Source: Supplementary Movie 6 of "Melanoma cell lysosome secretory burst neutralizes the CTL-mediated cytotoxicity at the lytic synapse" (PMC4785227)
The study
The authors bring human CTL clones together with target cells in culture and film the target cell's side of the contact, asking how its late endosomes and lysosomes behave during a CTL encounter.

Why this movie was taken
It is a live test of lysosomal vesicle exposure at the surface of a D10 cell (a human metastatic melanoma line) pulsed with the peptide the CTL recognises. The CTL was preloaded with the dye CMFDA (green). Avidin-sulforhodamine (Av-SRho, 8 µg/ml) is in the medium; it binds serglycin proteoglycans, which become exposed at the cell surface when vesicles fuse with it. Its signal is shown in pseudo-colour representing intensity. The melanoma cell itself carries no green dye and is seen in the grey image. Single panel, spinning-disk confocal; the clock at upper left runs from 00:00 to 08:30 (the caption says time is in minutes; read here as min:s). Scale bar 5 µm.

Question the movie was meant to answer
Does Av-SRho signal on the melanoma cell change, or not, when it meets a CTL, and if so where and when?

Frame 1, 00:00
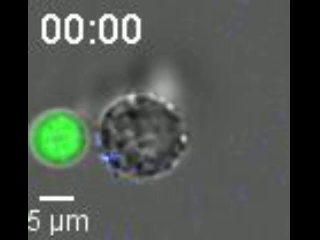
A cytotoxic T lymphocyte is close to its prey but has not visibly engaged it. The CMFDA-loaded CTL is a smooth sphere about 8 µm across, without the flattened face a T cell normally forms at a synapse, and a gap of 1-2 µm separates it from the larger, granular D10 melanoma cell.

In such pairs, the T-cell receptor recognises peptide-MHC on the target, and the CTL then polarises and secretes perforin and granzymes into the contact. Perforin pores admit calcium and granzymes. In many cell types, calcium entry drives lysosomes to fuse with the plasma membrane, which can help repair it. The experiment asks whether the melanoma cell exposes its lysosomal contents this way. Avidin-sulforhodamine in the medium should bind serglycin once fusion opens a vesicle to the outside. CTL granules also carry serglycin, so signal at a future contact would not by itself identify which cell released it.

The melanoma cell already carries a little low-intensity Av-SRho on its margin facing the CTL and just below; the rest of its outline is almost bare. This is the baseline: probably earlier spontaneous exocytosis or probe stuck to the surface, though an earlier brief touch cannot be excluded.

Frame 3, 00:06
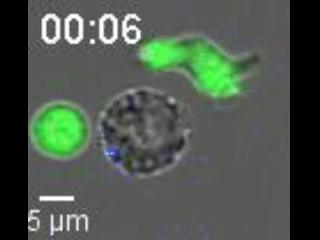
A second CTL has entered the scene, and it is the likelier attacker. The earlier note treated the round CTL as the hunter, but that cell is still spherical and separated from the melanoma cell. The newcomer is stretched to about 15 µm, with a narrowed waist and a thin process at its far end, the shape of a motile T cell. In crawling T cells, actin pushes out the front while myosin squeezes the body and retracts the rear. The thin process may be the trailing uropod, but one frame cannot show direction. T cells usually crawl about 10 µm per minute, so if the clock is min:s it probably came down into focus; the blurred shadow above the melanoma cell at 00:00 may have been this cell.

It remains roughly 2-3 µm from the melanoma cell, with no visible synapse. Av-SRho persists only in the older low-intensity patch, slightly reduced and away from the newcomer, so no new vesicle exposure is evident before contact.

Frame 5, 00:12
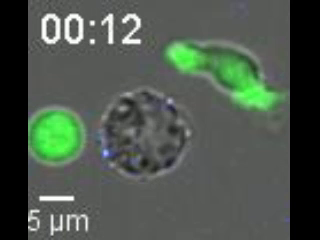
The elongated CTL is passing the melanoma cell by rather than engaging it. Both its ends have shifted about 4-6 µm in the same direction, widening the gap to roughly 4-5 µm. A broad lobe with a faint fringe now leads, probably an actin-driven front, while the rounded knob behind the waist follows, probably as the uropod. This corrects the earlier guess that the thin process was the trailing uropod: it lay on the advancing side and is now gone, more like a short-lived exploratory protrusion. Such a step in 6 s would be unusually fast for crawling, so drift may contribute, or the clock may not be min:s.

The round CTL remains unpolarised and detached. On the melanoma cell, the old Av-SRho patch has shrunk to a small spot, and a very faint trace tints the margin facing the elongated CTL. That trace is within baseline fluctuation, so without contact there is still no convincing lysosomal exposure.

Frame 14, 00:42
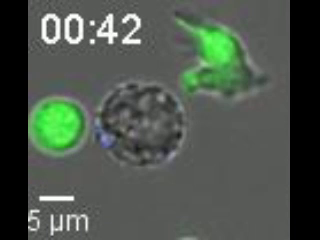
The elongated CTL is probing its surroundings, and an arm now reaches toward the melanoma cell. Over this interval it pulled in its front, rounded up at one end, spread into a triangular shape, stretched out again and then folded. Probably actin bursts push out competing protrusions while myosin withdraws the losers. An earlier bulge on the melanoma-facing side had already gone by 00:36, so the new arm may also be temporary. Its tip stops about 1-2 µm short, with no flattened synapse. The earlier note had this CTL passing by; instead it stayed beside the target and turned an arm back.

Such complete remodelling every 6 s, along with the melanoma granules' rearrangement, is too fast for ordinary crawling and strengthens the doubt about reading the clock as min:s.

The melanoma cell's Av-SRho patch nearly vanished at 00:24, then returned as a low-intensity cluster facing the still-round CTL. This is baseline fluctuation, perhaps from focus, and not evidence of triggered lysosomal exposure.

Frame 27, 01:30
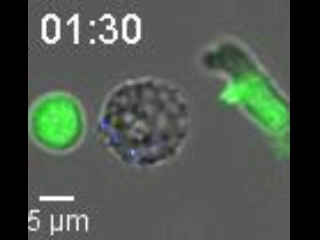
The elongated CTL lets go of its approach without forming a synapse and redirects its motility away from the melanoma cell. Its arm came within roughly 1-2 µm at 00:54, without visible flattening or spreading against the target, so there is no sign of the sustained TCR engagement that normally stops a T cell. By 01:06 the CTL was extending away, and from 01:12 new protrusions on its far side drew the body out into a long column. The former arm persists as a dark, CMFDA-poor knob trailing behind. It was therefore probably becoming a uropod, which weakens my earlier reading of it as an actin-driven probe. A new bulge now points back toward the target, about 4-5 µm short.

The round CTL remains detached and unpolarised. Av-SRho appears in small, mostly low-intensity spots on the melanoma margin facing it and along the underside, but the spots fade at 01:18 and return by 01:30. They lie away from the motile CTL, so this is more likely spontaneous exposure, vesicle or cell movement, or focus than a response to attack.

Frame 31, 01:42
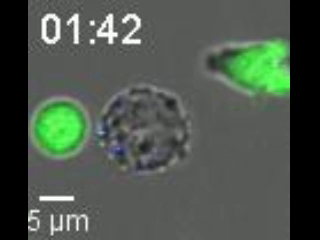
The motile CTL gives up its last protrusion toward the melanoma cell and swings its front around, still without engaging. The bulge that pointed at the target is gone by 01:36, when a new lobe appears on the opposite side. By 01:42 the body is a cone, its broad, notched front facing away. Probably actin is rebuilding the front there, leaving competing lobes on either side of the notch.

Its dark, CMFDA-poor knob barely moves while the body pivots around it, which supports the uropod reading and suggests it is an adhesive anchor. The dark zone shortens as dye-filled cytoplasm extends toward the knob; packed organelles or focus could explain the low dye there.

The round CTL and melanoma cell shift together by about 1 µm, remaining separated by roughly 1.5-2 µm, with no flattening. Av-SRho on the facing margin nearly fades at 01:36 and returns as a small, slightly brighter spot at 01:42. That matches earlier flicker, so triggered lysosomal exposure is still not evident.

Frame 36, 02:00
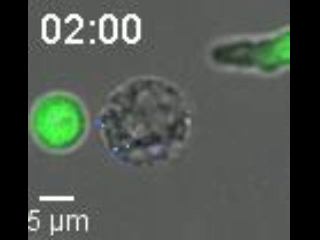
The motile CTL is leaving, pulling its cell body away and stretching its uropod out behind it. The broad, notched front is gone by 01:48. Dye-filled cytoplasm then moves steadily away from the tail, reversing the earlier flow toward the knob, until a CMFDA-poor tail about 5-6 µm long remains behind a waist at 02:00. The tail tip moves only about 1 µm along the cell's axis, as expected if it still adheres while actin pulls the front ahead and myosin squeezes the rear. A pale, textured core in the tail fits organelles excluding dye, though thinness or focus would also dim it.

No synapse has formed on either side. The other CTL stays round, about 2 µm from the melanoma cell, but at 01:48 it puts out a short, thin spike beside the target, not toward it, which is gone by 01:54. This is its first visible protrusion and probably a brief actin burst that failed to become a front. Av-SRho fades at 01:48, then returns at the facing margin and underside, with a few brighter points. Its repeated return to these sites suggests lingering exposed material passing through focus, more than fresh lysosomal fusion each time.

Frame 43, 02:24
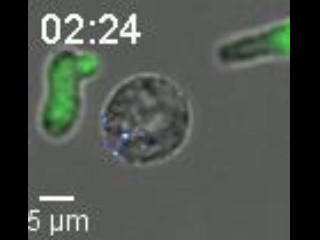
The round CTL has broken symmetry and become motile, so my earlier view of the other CTL as the likelier attacker now looks doubtful. A slight bump at 02:06 becomes a pointed protrusion by 02:12. By 02:18 CMFDA-filled cytoplasm has passed through a waist into a rounded front, leaving a column about 12 µm long. Probably actin opens the front while myosin squeezes the rear, which has moved up about 2 µm. The first protrusion ran alongside the melanoma cell, but a new lobe at 02:24 bends toward it, still 3-4 µm short. The trigger is unknown; nothing shows TCR engagement.

The departing CTL's tail has moved only about 1 µm, consistent with continued anchorage.

On the melanoma cell, Av-SRho persists as bright puncta on the facing, lower side, some now inside the outline. These may be endocytosed probe or surface spots above or below focus. They were already present before the CTL polarised, so they remain pre-contact baseline.

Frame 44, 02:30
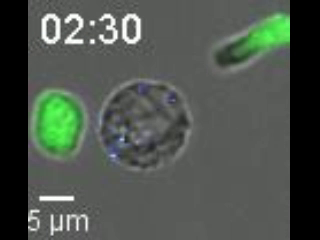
The newly motile CTL has abandoned its first advance: it has pulled its lobe and column back into a compact, slightly tapered ovoid about 9-10 µm long. Probably the actin-driven front collapsed and cortical myosin rounded the cell up. CMFDA looks brighter as the cell thickens, most likely because more cytoplasm now lies in focus. The retreat leaves the CTL beside the melanoma cell, about 2 µm away, with no flattened face. Turning toward the target at 02:24 was therefore probably exploratory, not the start of engagement.

In the departing CTL, dye-filled cytoplasm has moved 2-3 µm back toward the tail, shortening the CMFDA-poor zone. The tail tip shifts only about as far as the melanoma cell drifts, so it is probably still anchored.

On the melanoma cell, Av-SRho fades at the facing margin, but bright lower puncta remain. Two faint patches appear near the top, away from any contact; vesicle movement or focus could explain them, so triggered exposure is still not evident.

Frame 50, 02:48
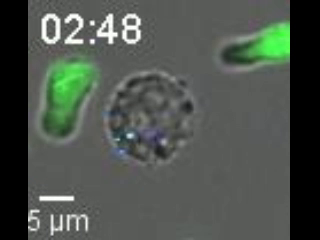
The CTL beside the melanoma cell polarises again, so its rounding at 02:30 was a pause between protrusions, not a lasting retreat. It is nearly spherical at 02:36, but a thin, CMFDA-poor fringe has opened on its upper, target-facing side. By 02:42 dye-filled cytoplasm has followed through a neck into a lobe there. That order fits actin pushing out a thin front and cortical myosin then squeezing the cell body into it.

The lobe comes within about 1 µm of the melanoma cell without flattening. By 02:48 the broad front has turned alongside the target, 2-3 µm away, trailing a CMFDA-dim rear, probably a young uropod like the departing CTL's tail, which still hardly moves.

On the melanoma cell, Av-SRho stays as one bright lower spot until 02:42, then appears as several spots, some well inside the outline. These lie away from the closest approach and match the earlier flicker, so probe-filled vesicles or focus explain them better than contact-triggered lysosomal exposure.

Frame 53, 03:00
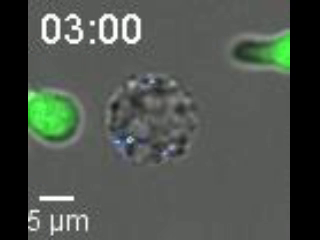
Both CTLs are now backing off, and the melanoma cell still meets no synapse. At 02:54 the nearer CTL has withdrawn its broad, target-side front into an ovoid, leaving only a small, textured, CMFDA-poor protrusion at its upper end, probably an actin ruffle or bleb. By 03:00 that is gone and the cell has swung around. Its dye-filled body extends away from the target and partly out of view, while a smooth, rounded end faces the melanoma cell across a gap widened to about 4 µm. That end is probably a rear being drawn in by myosin.

The departing CTL's tail tip, nearly fixed until 02:54, then moves 1-2 µm away, clearly more than the melanoma cell drifts, so its adhesion is probably slipping or releasing.

On the melanoma cell, Av-SRho vanishes from the lower margin at 02:54 and returns by 03:00, with weaker patches at the top and underside. Appearing as the CTLs withdraw, these still look like resident probe-bearing vesicles or surface spots moving through focus, although spontaneous fusion cannot be excluded.

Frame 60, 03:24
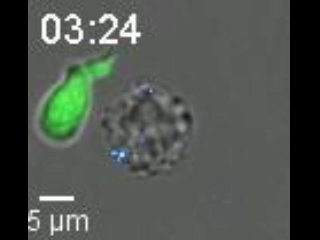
The nearer CTL reverses its retreat and makes the closest approach so far, then slides past the melanoma cell. My earlier "backing off" was therefore only temporary. By 03:12 it has drawn its outlying body back into a near-sphere, with a thin, CMFDA-poor fringe on its upper side, probably new actin protrusion. By 03:18 dye-filled cytoplasm follows into a broad, ruffled front, one corner of which just reaches the target's upper flank. This may be a brief touch, though overlap at different heights could look the same. The contact does not flatten or last: by 03:24 the front has narrowed to a thin arm passing above the target, 4-5 µm away, the body about 2 µm off.

The departing CTL's tail finally lets go, jumping 4-5 µm by 03:18 before leaving view.

Av-SRho gathers at the melanoma cell's lower margin by 03:24, with a weaker patch on top. Neither lies at the possible touch site, and both spots were present before it, so lysosomal exposure triggered by the CTL is still not evident.

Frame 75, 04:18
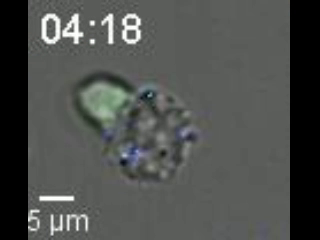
The CTL finally engages: what looked like sliding past at 03:24 ended in withdrawal, then a return to the melanoma cell. It rounds into a sphere by 03:36, sends out protrusions at opposite ends by 03:42, then keeps only a target-side one. By 03:54 this is a broad, ruffled lobe, probably an actin-rich front, lying within 1 µm of the facing flank or already touching it. By 04:00 the lobe has moved onto the upper flank, and the body follows. By 04:18 the rear knob is absorbed and a face roughly 7-8 µm wide lies against the target. Stopping and flattening are what TCR recognition of peptide-MHC normally produces, so this is probably a forming synapse, though granule release is not visible. CMFDA dims steeply at 04:18 as a thick dark rim appears around the CTL, so the cell is probably leaving the focal plane rather than losing dye, and the width of the face is only approximate.

Av-SRho now marks both edges of the contact. The upper spot predates it; the weak lower one could be early exposure, carried probe or CTL serglycin. Patches on the far flank were there by 03:48, so triggered lysosomal exposure remains unproven.

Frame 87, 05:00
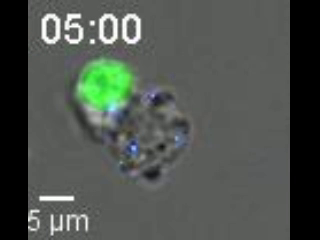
The CTL stays attached to the melanoma cell, and Av-SRho now appears inside the contact itself for the first time. Its hold has lasted about a minute on this clock, in contrast to the earlier brief approaches, which strengthens the case for a TCR-driven synapse. The CTL is still remodelling: two thin spikes open on its far side at 04:30, and from 04:36 a CMFDA-poor extension lies along the target's flank while the dye-filled body rounds up above it. This extension is probably a thin, actin-rich sheet, though it could be cell body outside the confocal plane. CMFDA almost vanishes at 04:24-04:30 and returns brightly at 04:36, so the dimming was focus, not leakage.

The contact carries no distinct Av-SRho through 04:48. A clear spot appears there at 04:54 and is still present at 05:00. Because the CTL's dye was already back at 04:36, refocusing is a less likely reason for the delay, though the focus still varies. This is the best candidate yet for lysosomal exposure at the synapse, but secreted CTL serglycin or a drifting older punctum would look the same, and two time points do not show that it lasts. The top, lower and far-flank spots predate it and keep flickering.

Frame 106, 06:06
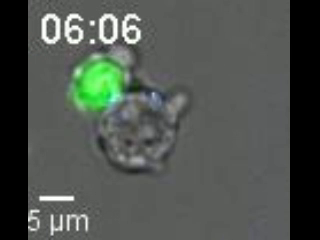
The contact Av-SRho signal now passes the test of persistence: it stays at the interface throughout, moving with the two cells and strongest around 05:54, while the lower and far-flank spots mostly fade. The top spot, which predates contact, also remains. The drifting-punctum explanation weakens, and sustained vesicle exposure at the synapse becomes likely. The signal overlaps the CTL's edge, however, so secreted CTL serglycin could contribute as much as melanoma lysosomes.

The CTL holds on as a compact sphere, its contact narrowed to about 4 µm. The CMFDA-poor extension I read as an actin sheet shortens to a knob and is gone by 05:30, so it was more likely a retracting uropod or a melanoma bleb.

By 06:06 the melanoma cell has a smoother outline and a 3-4 µm protrusion on its upper far flank, probably a bleb where membrane detached from the cortex. Perforin-driven calcium entry can cause this, but melanoma cells also bleb spontaneously. A similar dye-free bulge sits on the CTL; its owner is unclear.

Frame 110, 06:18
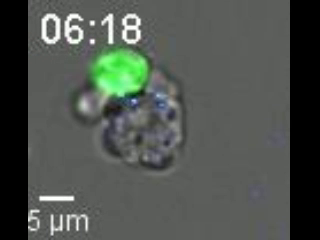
The melanoma cell is now remodelling its surface vigorously under the CTL, probably as its cortex repeatedly loses and regains hold of the membrane. Its single far-flank protrusion becomes a cluster of rounded blebs by 06:12, then a broad, smooth-edged bulge rising beside the CTL. Perforin-driven calcium entry could cause this, but neither pore formation nor death is shown.

The CTL keeps its grip while shifting about 3 µm over the target's top, flattening to roughly 8 by 7 µm. The dye-free bulge touches only the CTL at 06:12, on the side away from the melanoma cell. By 06:18 one hangs by a pale neck near the contact's edge, so it is probably the CTL's uropod or bleb.

Av-SRho still overlaps the CTL's edge at 06:12, but by 06:18 the interface spot lies mostly on the melanoma side, clear of CMFDA. That favours material on the target's membrane, either its own exposed lysosomal contents or deposited CTL serglycin, although a neighbouring older spot may have moved there. The top spot persists.

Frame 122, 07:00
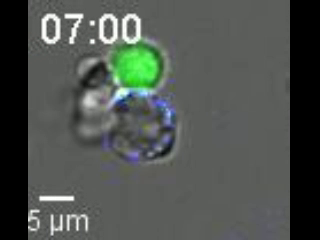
The melanoma cell is blebbing violently under the attached CTL, and Av-SRho now spreads around its body margin while also holding at the contact. Label away from the CTL rises three- to four-fold in one clock step at 06:24, stays high, and from then on exceeds the contact signal. By 06:42 it lines much of the granular body's edge, often along bleb bases rather than outer edges. Vesicle exposure may therefore have become cell-wide, although spread of contact material or newly focused surface could contribute.

Clear, granule-free blebs emerge opposite the CTL at 06:24, swell to roughly 6-8 µm by 06:30 and have largely been drawn back by 06:54. A separate bleb beside the contact, already there at 06:24, is replaced by a larger lobed cluster by 07:00. Probably myosin-driven pressure repeatedly tears membrane from the cortex, as in perforin injury or early apoptosis, while the granular body compacts to about 10 µm. Death is not shown.

At the synapse, Av-SRho persists through every bleb and fluctuates without a steady rise, then lies in a bright band about 5 µm wide beneath the CTL at 07:00. This supports contact-linked exposure, though that serglycin could still be the CTL's. The interior stays mostly unlabelled, arguing against wholesale probe entry. The CTL remains a compact, dye-filled sphere, so the dye-free bulge I assigned to it was more likely a melanoma bleb.

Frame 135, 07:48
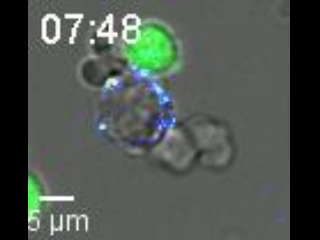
The melanoma cell keeps blebbing under attack while Av-SRho builds further around its body margin. Label away from the contact roughly doubles between 07:06 and 07:48, apart from a dip at 07:12 that is probably focus, while the contact stays labelled but only fluctuates. By 07:48 the contact band has narrowed to about 2-3 µm as the spherical CTL shifts slightly outward. A bright row runs from it down the adjoining flank, with separate spots on the opposite shoulder and lower margin. This may be widening lysosomal exposure or spread of contact material; CTL serglycin remains possible.

Pale, granule-free blebs emerge on that flank by 07:18, already several micrometres across, and enlarge into a lobed protrusion about 11-12 µm long. Probably cytosol flows into membrane freed from the cortex. The blebs are almost free of Av-SRho, so exposed serglycin stays mostly on body membrane. The darker blebs beside the CTL persist, suggesting impaired retraction.

The interior remains largely unlabelled, so lysis is not shown. Another CMFDA-loaded CTL enters nearby without touching.

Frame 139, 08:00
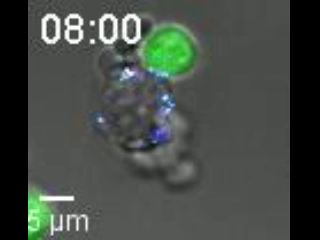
The CTL and its bleb-covered target are turning together as one conjugate, so the adhesion is firm enough to carry both cells. The contact shifts by about 2-3 µm, and the blebs and most Av-SRho spots move around the melanoma body in the same sense, largely keeping their order. That fits probe fixed to exposed surface material better than freely diffusing. Bleb forces or CTL pushing probably drive the turn.

The contact stays labelled in a narrow band of about 3 µm, but by 08:00 the row running down the flank has split into separate patches, and the opposite shoulder is at least as bright. Rotation and a slight focus change could produce this split, so fresh lysosomal fusion is not shown, and CTL serglycin remains a possible source.

The long lobed protrusion bends at 07:54, then becomes smaller blebs tucked against the body, suggesting that the rebuilt cortex is retracting some membrane, unless part has left focus. The interior still excludes most probe, so lysis is not evident.

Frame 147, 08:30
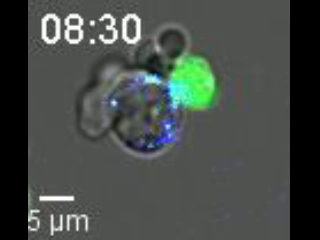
The melanoma cell now carries its strongest Av-SRho contact signal of the movie under the CTL. An intense point appears at the contact at 08:18, becomes a larger focus of the highest intensity at 08:24, then a less intense but broader patch, about 4 µm along the interface, at 08:30. By then total contact signal has roughly doubled from 08:18. Label elsewhere on the body, including a well-marked lower flank, stays near its level since 08:06, so the rise is local and fits fresh vesicle fusion at the synapse. The CTL's dye dims and returns between 08:18 and 08:30, so focus contributes something. The patch overlaps the CTL's edge, and melanoma lysosomes and CTL granules could both supply the serglycin.

The turn is not steady. From 08:06 to 08:18 the CTL swings slightly back; then, in one clock step, it moves about 7 µm round the target, with the dark blebs and shoulder label still beside it. Much of the conjugate therefore turns together, perhaps driven by bleb forces. Blebs disappear on one side and regrow on the far side by 08:30, while the body stays rounded, suggesting an unstable but still contractile cortex.

Overall, Av-SRho fluctuates before attachment, then persists at the contact and spreads over the body. The mostly unlabelled interior argues against gross rupture, and death remains undemonstrated.

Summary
A CTL kills by recognising peptide-MHC, forming a synapse and secreting perforin and granzymes. In other cells, calcium entering through membrane wounds makes lysosomes fuse with the surface, which aids repair (PMC4814109). Av-SRho reports such exposure by binding serglycin.

Here one CTL probes near the melanoma cell, then leaves. The other, initially round, polarises at about 02:12 and makes reversible approaches, including a possible brief touch near 03:18. It reaches the target again at 03:54-04:00, spreads by 04:18 and stays attached, probably through a TCR-driven synapse. Before this, Av-SRho only flickers in small spots. A clear spot enters the contact at 04:54 and persists. From 06:06 the melanoma cell blebs, vigorously by 06:24-06:30, probably because its membrane detaches from the cortex. At 06:24 label also rises around the rest of the body and from then on exceeds the contact signal. The contact signal is strongest at 08:24-08:30. Perforin pores, calcium entry and death are not shown. The cells reshape so much per 6 s step that real intervals may be longer than the clock suggests.

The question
Yes, Av-SRho changes, in two steps, but the movie only partly shows why. Spots on the melanoma cell at 00:00, 01:42 and 03:00 precede stable attachment, so they are baseline; D10 cells filmed alone in the same study carry similar spots. Signal enters the contact at 04:54, about a minute after attachment on this clock, and persists. From 06:24 it also lines the body margin, and the contact itself rises again at 08:18-08:30. At 06:18 the signal lies mostly on the melanoma side, but at 06:06 and 08:30 it overlaps the CTL's edge, and CTL granules also carry serglycin, so this pair alone leaves the source open. The study's companion movies help. Contact label builds with another pulsed D10 cell, but not in the film with unpulsed cells or the film with a SNAP-23-silenced D10 cell. Av-SRho also builds at a contact without visible co-accumulation of the dye preloaded into the CTL's granules, although that dye had faded. These favour recognition-dependent exposure of the melanoma cell's own vesicles, but each is a single example.

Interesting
1. Contact label precedes obvious blebbing (04:54 versus 06:06), while body-wide label rises with it (06:24). Local vesicle exposure may be an early response to attack and wider exposure a response to broader injury, or CTL secretion may come first. I am confident of the order, not the cause. Image calcium, a perforin-pore dye and tagged melanoma lysosomes together, using perforin-deficient CTLs and serglycin-deficient melanoma cells as controls.

2. Blebs remain almost free of Av-SRho while the body membrane is labelled (07:48, 08:30). Exposed serglycin may be held on cortex-supported membrane, or blebs may lie partly outside focus. I am moderately sure of the exclusion. Test it with three-dimensional imaging of a membrane marker, actin and Av-SRho.

3. The CTL swings one way round its target (07:48-08:00), drifts back (08:06-08:18), then jumps about 7 µm in one step (08:24), with neighbouring blebs and label staying beside it. Firm adhesion may carry both cells, perhaps driven by blebbing or CTL forces. I am fairly sure of the shared turn, unsure of its driver. Track surface-bound beads, then inhibit melanoma myosin or block LFA-1 after attachment.

